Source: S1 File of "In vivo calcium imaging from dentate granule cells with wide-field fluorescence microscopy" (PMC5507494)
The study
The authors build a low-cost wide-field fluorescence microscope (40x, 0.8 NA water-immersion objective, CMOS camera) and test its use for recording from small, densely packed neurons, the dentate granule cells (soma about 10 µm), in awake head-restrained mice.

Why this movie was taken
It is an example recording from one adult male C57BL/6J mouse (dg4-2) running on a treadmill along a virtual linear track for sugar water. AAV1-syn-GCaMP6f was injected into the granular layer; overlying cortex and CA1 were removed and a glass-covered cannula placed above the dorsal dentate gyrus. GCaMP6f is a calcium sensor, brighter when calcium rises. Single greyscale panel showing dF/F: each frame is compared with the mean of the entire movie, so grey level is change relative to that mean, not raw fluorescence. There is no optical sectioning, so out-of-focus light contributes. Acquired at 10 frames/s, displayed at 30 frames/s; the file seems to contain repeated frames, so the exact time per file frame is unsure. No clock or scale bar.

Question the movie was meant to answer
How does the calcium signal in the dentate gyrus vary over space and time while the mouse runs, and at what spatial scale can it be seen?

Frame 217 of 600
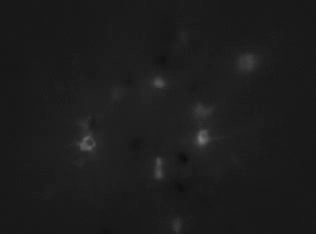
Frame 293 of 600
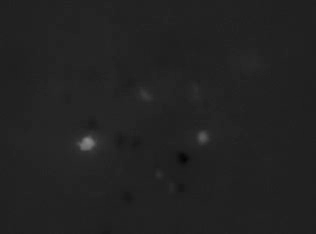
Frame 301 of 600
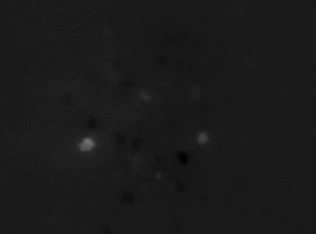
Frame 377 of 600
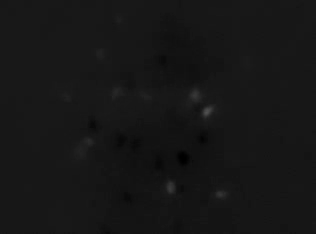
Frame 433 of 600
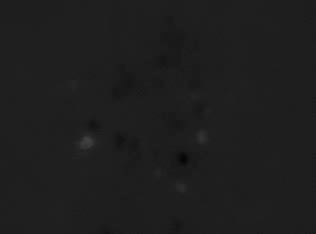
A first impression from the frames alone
Centre of the soma lags the rim on the way up and outlasts it on the way down, in two separate active periods. Seen: the soma appears as a bright rim around a dim centre at 206-223. The centre is still a dim notch at 240 and the soma is a solid disc by 257-293. As the signal falls, a small bright remnant persists at 342-377. After the second active period a similar remnant persists at 462-479 beside a dark crescent. Both remnants lie approximately where the dim centre was at 240. Inference: nuclear calcium signal lags and outlasts cytoplasmic signal, so the nucleus integrates bursts over seconds. Repetition at the same place makes a chance focus shift less likely. A cell lying above or below, or leaked GCaMP with different nuclear kinetics, remains possible.

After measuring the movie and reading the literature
Cell centre fades late, once brightening late
In one bright cell of the mouse dentate gyrus, a round, nucleus-sized centre faded later than the surrounding rim in both of its active periods but brightened later in only one of the two, which fits a slower calcium signal in the nucleus without proving it.

GCaMP is largely kept out of the nucleus, so labelled neurons often look like rings. If some indicator enters, the nucleus can show its own signal. The reader reported a centre that lags its rim both up and down, in two active periods of one cell.

Counts narrow this. The centre rose late in 1 of 2 periods and fell late in 2 of 2. In the first, a closed bright rim surrounds a dark hole at frames 206-223, fills by 248-257, and leaves a central remnant at 342-382. The centre reaches half height 8.5 frames after the rim and falls through it 24 frames later. Background choice does not matter. Of 52 same-sized patches elsewhere in the cell, none lags by more than 0.5 frame on the rise or 3 on the fall. In the second period, centre and rim rise together (389.4 and 389.6) without a visible dark-centred ring. Fading is late by 26 frames against the final baseline, but by only 0.7 to 5 frames against the pre-burst level.

What is seen is a round, nucleus-sized region with slower fluorescence. That it is a nucleus is inferred. No nuclear marker, optical section, targeted indicator or spike record exists here. A simple integrator failed its test: the filter fitted to period 1 predicts period 2 worse than a scaled rim does, and correcting for a neighbouring lobe does not help.

Other cells give mixed support. In six events from four ring-like cells, the rise lagged by more than 2 frames in 2 of 6, with one reversed. The fall was late in 5 of 6, usually by a few frames. A survey of 41 spots found no general rise lag. I therefore claim nothing for dentate cells in general.

A slower nuclear compartment remains the best explanation, at about 70%. An overlapping cell at another depth, at about 20%, could explain why the two periods differ. The dF/F scaling cannot move half-times, and the late region is not block-shaped.

The source paper treats cells as units; neither its text nor Figs 1 and 3 or supplements report this. The nearest paper opened says responses are faster in cytoplasm than nucleus, and nucleus-filled GCaMP6 cells decay slowly. Uncaging work found no envelope delay, so indicator, buffering or geometry may matter. What is left is one in vivo dentate example, useful chiefly as a caution that single-cell traces can mix two compartments.

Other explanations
1. A different cell above or below on the same line of sight (about 20%). For: wide-field imaging, 6.36 um axial FWHM with the cannula; different time constants and no rise lag in period 2; a displaced second remnant. Against: it must be nucleus-sized, lie within a closed rim and follow the rim in both periods; the right cell would need a similar coincidence in its first event.

2. Focus or brain movement (about 4%). For: only lateral motion was corrected; the dark cell's centroid moves by about 1 px. Against: smooth, localised delay over tens of frames.

3. Compression, dF/F display or background subtraction (about 6%). For: 8 and 16 px block edges; relative grey levels can create an apparent remnant, and the period-2 fall lag depends on baseline. Against: a fixed F0 per pixel cannot change half-times, and the late region is round.

Slow nuclear indicator kinetics, without slow nuclear calcium, is a sub-case of the best explanation and cannot be separated. The cell sits at one of the brightest spots in Fig 3A, and nucleus-filled GCaMP6 cells are reported to decay slowly.

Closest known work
Nearest: PMC4846379 (opened by keyword passages). Same: says indicator responses are larger and faster in the cytoplasm than in the nucleus (as unpublished data), that nucleus-filled GCaMP6 cells decay more slowly, and that GCaMP exclusion gives annular labelling. Differs: visual cortex and cultured neurons; the passages show no rim and centre traces within a dentate cell. Left as new: only a single-cell, same-soma example in the dentate gyrus of an awake mouse.

PMC1950097 (opened by passages). Same: cytosolic rises spread to the nucleus in hippocampal neurons. Differs: calcium uncaging, and no measurable delay at the envelope, which counts against a simple envelope barrier.

PMC3403568 (opened). Same: proposes non-infolded nuclei as calcium integrators. Differs: a modelling abstract.

PMC9699699 (opened by passages): progressive nuclear filling by GCaMP in vivo; no rim-centre lag seen in the passages.

PMC5904127 (opened by passages): cytosolic and nuclear calcium in the same neuron under high potassium; no lag value found in the passages.

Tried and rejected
Single nuclear filter: period 1 fit fails to predict period 2 (R2 0.899 against 0.945 for the scaled rim), with or without the neighbour lobe. This rejects it as tested.

General edge-versus-core test on 41 detected spots: no rise lag overall (median 0.13 frame; 3 above +1 and 2 below -1 of 38); small later core fall (median 1.1; 19 above +1 and 2 below -1 of 35). It assumes a central nucleus and mixes neighbours.

Ring cells: upper and lower cells show no rise lag (-0.3 to +0.3) although a dark-centred ring is visible; the upper cell's fall lag changes sign with hole position; the right cell's second event has a negative rise lag.

Single-exponential period-1 fits were badly constrained and not used. Small bumps near 310 and 429 gave no interpretable ring. PMC3777791 was not available; PMC3003860 was unrelated.

